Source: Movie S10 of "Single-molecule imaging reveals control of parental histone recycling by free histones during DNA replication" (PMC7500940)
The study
The authors stretch single lambda DNA molecules (48.5 kbp) carrying a few fluorescent nucleosomes, tether both ends to the glass of a microfluidic channel, and replicate them in cell-free Xenopus laevis egg extracts. TIRF microscopy follows the original (parental) histones and the growing replicated DNA together.

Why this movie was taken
It is one example of an individual encounter between a replication fork and a nucleosome. No cells are filmed; the strip is one DNA molecule, both colours merged. Yellow is histone H4 labelled with Alexa Fluor 647 (H4-E63C), in nucleosomes put on the DNA beforehand. Red is Fen1-KikGR, a fluorescent fusion protein that decorates replication bubbles, so it marks newly replicated DNA; the ends of a red tract are the forks. Unlabelled histones from the extract are invisible. The movie covers 10-46 min of the replication imaging, about 1 min between frames. Scale bar 2 µm; no clock is printed.

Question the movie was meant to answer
What happens to the labelled histone, and to the fork, when a replication fork reaches a nucleosome?

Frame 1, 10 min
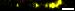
The system is one lambda DNA molecule carrying a few parental nucleosomes, each a histone octamer wrapped by about 147 bp and held on by many DNA contacts. In egg extract, Mcm2-7 helicases load with little sequence preference and are then activated as CMG, and each fired origin sends out two diverging forks. CMG must unwind the DNA a nucleosome is wrapped in, so the octamer has to be displaced. Other work shows that replisome parts such as Mcm2, and chaperones such as FACT, can bind the released histones. The experiment asks whether H4 is then lost to the extract, passed to daughter DNA behind the fork, or pushed ahead of it, and whether the fork slows or stalls. Unlabelled extract histones could also replace parental ones, which would look like loss.

At this moment the DNA looks unreplicated: no Fen1-KikGR tract stands out, so any bubble present is too small to detect. Parental H4 sits at three separate places, two dim and one brighter, and in a much stronger cluster further along the DNA. That cluster probably holds several nucleosomes or aggregated histone, so the isolated spots will be easier to interpret. Brightness alone cannot give the nucleosome number.

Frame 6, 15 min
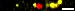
An origin has fired beside the brighter isolated nucleosome, and one of its two forks appears to have met that histone almost at once. Fen1-KikGR first shows faintly next to H4 at 13 min, then intensifies over two minutes into a compact tract about 1 µm long, as Fen1 accumulates on the newly replicated DNA.

The H4 signal is not lost. It stays at the tract's outer edge and shifts about 0.4 µm away from the bubble between 12 and 15 min, more than the neighbouring H4 spots wander. That displacement equals at least 1 kb of DNA, a pace compatible with fork speeds in extract. H4 is therefore probably moving with the fork, either because the octamer slides ahead of CMG or because released histones stay bound to the replisome; at this resolution the two look alike. Local DNA slack could contribute to the shift. There is no sign yet of transfer behind the fork. The opposite fork has not clearly reached the dim H4 spot ahead of it.

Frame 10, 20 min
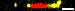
Both forks are now moving steadily, and the one carrying H4 keeps going with its histone. The Fen1-KikGR tract grows from about 1 to 2.7 µm in a little over four minutes, at least 5 kb of new DNA, or roughly 0.6 kb per minute per fork, close to the 0.5 kb per minute reported for Xenopus extracts (PMC11781033). Neither fork shows a lasting stall.

H4 stays at the outer edge of the tract throughout, moving about 1 µm. The far isolated H4, not yet reached by a fork, drifts only about 0.25 µm the same way, so the gap between them shrinks by about 0.7 µm. This makes local slack a weaker explanation and supports H4 travelling with the fork, either as a sliding octamer or as histones held by the replisome. Its signal shows no clear stepwise loss, and no H4 appears inside the tract, so transfer behind the fork is still not seen.

As the opposite fork approaches, the dim H4 bordering the strong cluster shifts about 0.35 µm toward the cluster between 15 and 17 min and becomes a shoulder on it. It may have been pushed ahead of that fork too, but Fen1 has not visibly reached it when it moves, so local DNA movement is as likely. By 20 min Fen1 extends to within about 0.25 µm of it.

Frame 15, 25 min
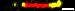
The two forks now behave differently: the one carrying H4 keeps replicating, while the opposite fork appears to have stalled at the dim H4 on the near edge of the strong cluster. The Fen1-KikGR tract lengthens from about 2.7 to 3.9 µm, almost entirely at the H4-carrying end. That fork has copied at least 2.5 kb in five minutes, about 0.5 kb per minute. Its histone cargo has not stopped it, but with no histone-free fork on this molecule to compare, a mild slowing cannot be excluded.

H4 moves another 0.9 µm just ahead of the tract with no clear loss of signal, while the far isolated H4 shifts only about 0.1 µm, narrowing their gap from 2.2 to about 1.5 µm. Sustained transport over this distance further favours histones moving with the fork, but still cannot separate octamer sliding from retention by the replisome. No H4 is seen left behind in the tract.

At the opposite end, the tract tip stays within about 0.2 µm of one place from 21 to 25 min, against H4 that is equally still. The bordering nucleosome, or the crowded histones just behind it, probably block CMG, although Fen1 advancing under the bright H4 would be hard to see in this merge.

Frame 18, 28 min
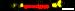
The opposite fork's encounter changes abruptly: between 25 and 26 min the dim H4 bordering the strong cluster disappears, along with part of the cluster's near face, so the H4 edge recedes about 0.6 µm. The cluster's total signal falls by nearly a fifth in the same step and stays down. H4 does not appear within the Fen1-KikGR tract, so some histones were probably evicted into the extract after the fork had stalled against them. Bleaching, or histones pushed into the saturated cluster, would look similar. The loss exposes a gap of about 0.3 to 0.6 µm, which is probably unreplicated DNA, or replicated DNA that has lost Fen1. The tract briefly reaches into the vacated position, then its end recedes, so there is no clear sustained advance yet.

The other fork still carries its H4 forward, unevenly. H4 barely moves until 27 min, then shifts about 0.3 µm. Steps from one frame to the next scatter by 0.1 to 0.15 µm throughout, so two small steps do not establish a pause. The tract's other end shifts the same way at 28 min, so slack explains part of that step. The gap to the far H4 narrows from about 1.5 to 1.2 µm, and that nucleosome has not yet been reached.

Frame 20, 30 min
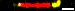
The fork carrying H4 keeps advancing at about its average pace. H4 moves about 0.35 µm in two minutes, roughly 1 kb of DNA, while the far H4 hardly moves, so the gap between them narrows from about 1.2 to 0.9 µm. Drift of the whole molecule is a poor explanation, because the tract's other end moves the opposite way.

At 29 min H4 has stepped ahead of the bright Fen1-KikGR, with only weak signal between them; by 30 min Fen1 fills that stretch and overlaps H4. Fen1 probably accumulates a little behind the replisome, though an octamer sliding ahead of CMG would look similar. H4 shows no clear loss.

The opposite tract end extends about 0.35 µm into the vacated gap, suggesting that fork has resumed after losing the histones in its way, or that Fen1 is returning to DNA already copied. The far H4 dims before any visible fork contact, so bleaching or blinking is likelier than eviction.

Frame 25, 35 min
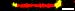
The fork carrying H4 has now brought its cargo up to the far H4 nucleosome. The carried H4 moves about 0.6 µm while the gap between the two shrinks from roughly 0.9 to 0.4 µm, and by 35 min they blur into one patch near the resolution limit. Neither signal is clearly lost, and Fen1-KikGR still ends just behind them, so the outcome of this second encounter is still open. From 32 to 34 min both H4 spots shift outward together with little change in their gap, so DNA slack probably contributed to that step.

The far H4 brightens again at 31-32 min, so its earlier dimming was not permanent bleaching or eviction, but probably blinking or movement out of the TIRF field.

The opposite fork is probably active again: Fen1-KikGR extends about 0.6 µm and closes most of the gap by 32-33 min. The cluster's near edge recedes about 0.4 µm as its border lobe merges with the rest. Histones there may be pushed together, though some loss or DNA movement would look similar.

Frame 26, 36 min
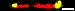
The replicated DNA abruptly loses Fen1-KikGR over about 1 µm inside the tract, while both outer ends hold their positions. DNA cannot become unreplicated, so this gap marks a change in the daughter DNA or its Fen1 coating, not in the forks. The likeliest causes are reversible: that stretch may have moved out of the shallow TIRF field, or Fen1 may have been released locally. Other molecules in this study show similar gaps that later refill. A break in one sister duplex cannot be excluded from one frame. A break of both is unlikely, because the H4 patch and the strong cluster barely move and the two tract segments do not pull back toward the tethers.

At the moving fork, the carried H4 and the far H4 now form one compact, brighter patch with no visible loss. The two are probably at or near contact, but their order and number cannot be resolved. No H4 appears in the gap or elsewhere in the tract, so transfer behind the fork is still not seen.

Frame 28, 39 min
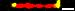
The fork carrying H4 has slowed since its cargo met the far H4 nucleosome. The joined H4 patch moves about 0.1 µm in two minutes, where the fork's earlier pace predicts about 0.3 µm, and Fen1-KikGR stays right behind it. Crowded histones ahead of CMG, or DNA tension near a tether, could cause this; over so short a time, a brief pause and a lasting slowing cannot be told apart. The patch becomes slightly smaller, which could mean tighter packing or modest histone loss.

Fen1-KikGR returns to most of the bare stretch by 38 min and all of it by 39 min, when two new thin spots appear elsewhere in the tract. The daughter DNA there was therefore intact: it probably moved temporarily out of the TIRF field, or Fen1 detached and rebound. No H4 appears within the tract.

The strong cluster narrows and extends sideways off the DNA axis, with its near edge receding at most about 0.15 µm, too little to establish fork progress.

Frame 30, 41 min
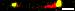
The daughter DNA loses visible Fen1-KikGR over more than 4 µm between 40 and 41 min, while the histones at both ends stay put. At 40 min the thin spots have refilled and Fen1-KikGR spans about 6.6 µm, with no clear further fork advance. One minute later it is nearly absent behind the H4 patch, leaving about 2 µm of bright signal tapering from the cluster into a faint, slanted tail. The refilled gap at 36-39 min makes a reversible cause likely: slack daughter DNA may have swung away from the glass and out of the TIRF field, with the slanted remnant still close enough to be lit. Mass release of Fen1 is possible. A break near the moving fork, with recoil toward the cluster, would also leave a one-sided remnant, and this frame alone cannot exclude it.

The H4 patch stays within about 0.1 µm of its place with no clear loss, so it is probably still held on DNA under tension, although sticking to the glass would look the same. The cause of the fork's slowing, whether crowded histones or tension near a tether, remains open. No H4 is seen in the remnant or in the stretch that went dark.

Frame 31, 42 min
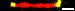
The replicated DNA is intact: Fen1-KikGR again runs without a gap from the H4 patch to the strong cluster, about 6.6 µm, as at 40 min. A severed, recoiled molecule would be very unlikely to stretch back to the same place within a minute. More likely, slack daughter DNA swung temporarily out of the shallow TIRF field, with its slanted remnant marking the part still near the glass. Fen1 release and rebinding remains possible, but would have to be fast over more than 4 µm. The gap at 36 min probably has the same kind of cause.

The H4 patch stayed in place through this excursion, which suits histones still held on tethered DNA. It has now shifted about 0.2 µm outward, within the range of its frame-to-frame wander and too little to show that the fork has restarted. H4 shows no clear loss and none appears within the restored tract, so there is still no visible transfer onto daughter DNA behind the fork.

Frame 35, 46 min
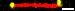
The fork carrying H4 ends the movie moving slowly at most. The joined H4 patch wanders about 0.1 to 0.2 µm back and forth and finishes about 0.15 µm further out, far short of the roughly 0.65 µm expected in four minutes at its earlier pace. Since the two H4 signals merged at 36 min, the patch has still crept about 0.4 µm outward with Fen1-KikGR behind it, about 0.13 kb per minute or under a third of the earlier rate. The fork may be pushing both histones slowly, or the DNA may be shifting. Packed histones or tension at a tether could slow it.

The daughter DNA remains intact but slack: a Fen1-KikGR loop bulges sideways by 44 min and is mostly drawn back by 46 min, supporting excursions out of the TIRF field. At the other end, the tract gains about 0.5 µm as the cluster shifts off the DNA axis, so fork progress and DNA movement are mixed there.

Overall, this fork probably carried its H4 more than 3 µm, at least 8 kb, without clear loss, by octamer sliding or retention at the replisome. The dim H4 at the opposite fork was probably evicted. No H4 is visible behind either fork; in another molecule of this study, transferred H4 stays easily visible inside the tract, so only transfer of very little label would be missed.

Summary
In egg extract, an origin fires and sends out two forks, each led by a CMG helicase that must displace nucleosomes in its path. Fen1-KikGR first marks new DNA at 13 min, beside a parental H4. From about 15 to 35 min, one fork copies DNA at roughly 0.5 kb per minute, with H4 always at its leading edge and no pause beyond the frame-to-frame scatter. H4 closes about 3 µm on the next nucleosome, so drift of the whole DNA cannot explain its travel. By 35-36 min the two H4 signals merge. The fork then slows to under a third of its earlier pace: the joined patch creeps only about 0.4 µm outward by 46 min.

The opposite fork behaves differently. The dim H4 in its path shifts toward the strong cluster at 15-17 min, and the fork stalls against it from about 21 to 25 min. At 25-26 min this H4 and the cluster's near face disappear. The Fen1-KikGR tip then advances about 1.7 µm by 46 min while the cluster's near edge recedes about 1.4 µm; the fork probably resumed, though DNA movement contributes. Fen1-KikGR gaps at 36 and 41 min refill, so the daughter DNA stays intact.

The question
The movie answers this partly, with two different outcomes on one molecule. At one fork, H4 is neither visibly lost nor left behind: it moves with the tip of the tract for more than 3 µm, at least 8 kb (compare 10, 25 and 35 min), and replication continues. The movie's legend calls this histone sliding. Whether the octamer slides ahead of CMG or its histones are held by the replisome is unresolved, and because the brightest H4 is near display saturation, a partial loss could be missed. The fork slows after H4 joins the next nucleosome (36-46 min), but tether tension could explain that. At the other fork, a stall is followed by loss of H4 at 25-26 min, probably eviction, though bleaching or merging fits too. Transfer behind the fork is never seen: transferred H4 in another molecule of the study is much brighter than anything inside this tract. One molecule cannot show how common each outcome is.

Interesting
1. The fork slows, without clearly stopping, once its H4 joins the far H4 (36-46 min), and the two signals creep outward together. Packed histones may resist CMG and be pushed as a pair, but a tether may be close; confidence is low. Arrays with nucleosomes at known positions far from the tethers, with and without FACT, would test this.

2. The cluster shrinks along the DNA from about 2 µm to under 1 µm by 46 min, and no H4 is visible where Fen1-KikGR replaces it. A fork may sweep histones together, evict some, or merely shift slack DNA. A dense H4 array in extract without forks, in another movie of this study, also loses about 30% of its signal in 11 min, so slow shrinkage need not be the fork's doing; the abrupt step at 25-26 min fits the fork better. Confidence is low to moderate. Unsaturated H4 intensities and a replication-blocked control over the same 36 min would distinguish these.

3. Fen1-KikGR vanishes from long stretches at 36 and 41 min and returns within minutes, as it also does in another molecule of this study. Slack daughter DNA probably leaves the TIRF field, and the sideways loop at 44 min shows that slack exists; rapid Fen1 release and rebinding is less likely. I am moderately confident. A DNA stain with deeper illumination, or buffer flow to pull the slack taut, would separate these.

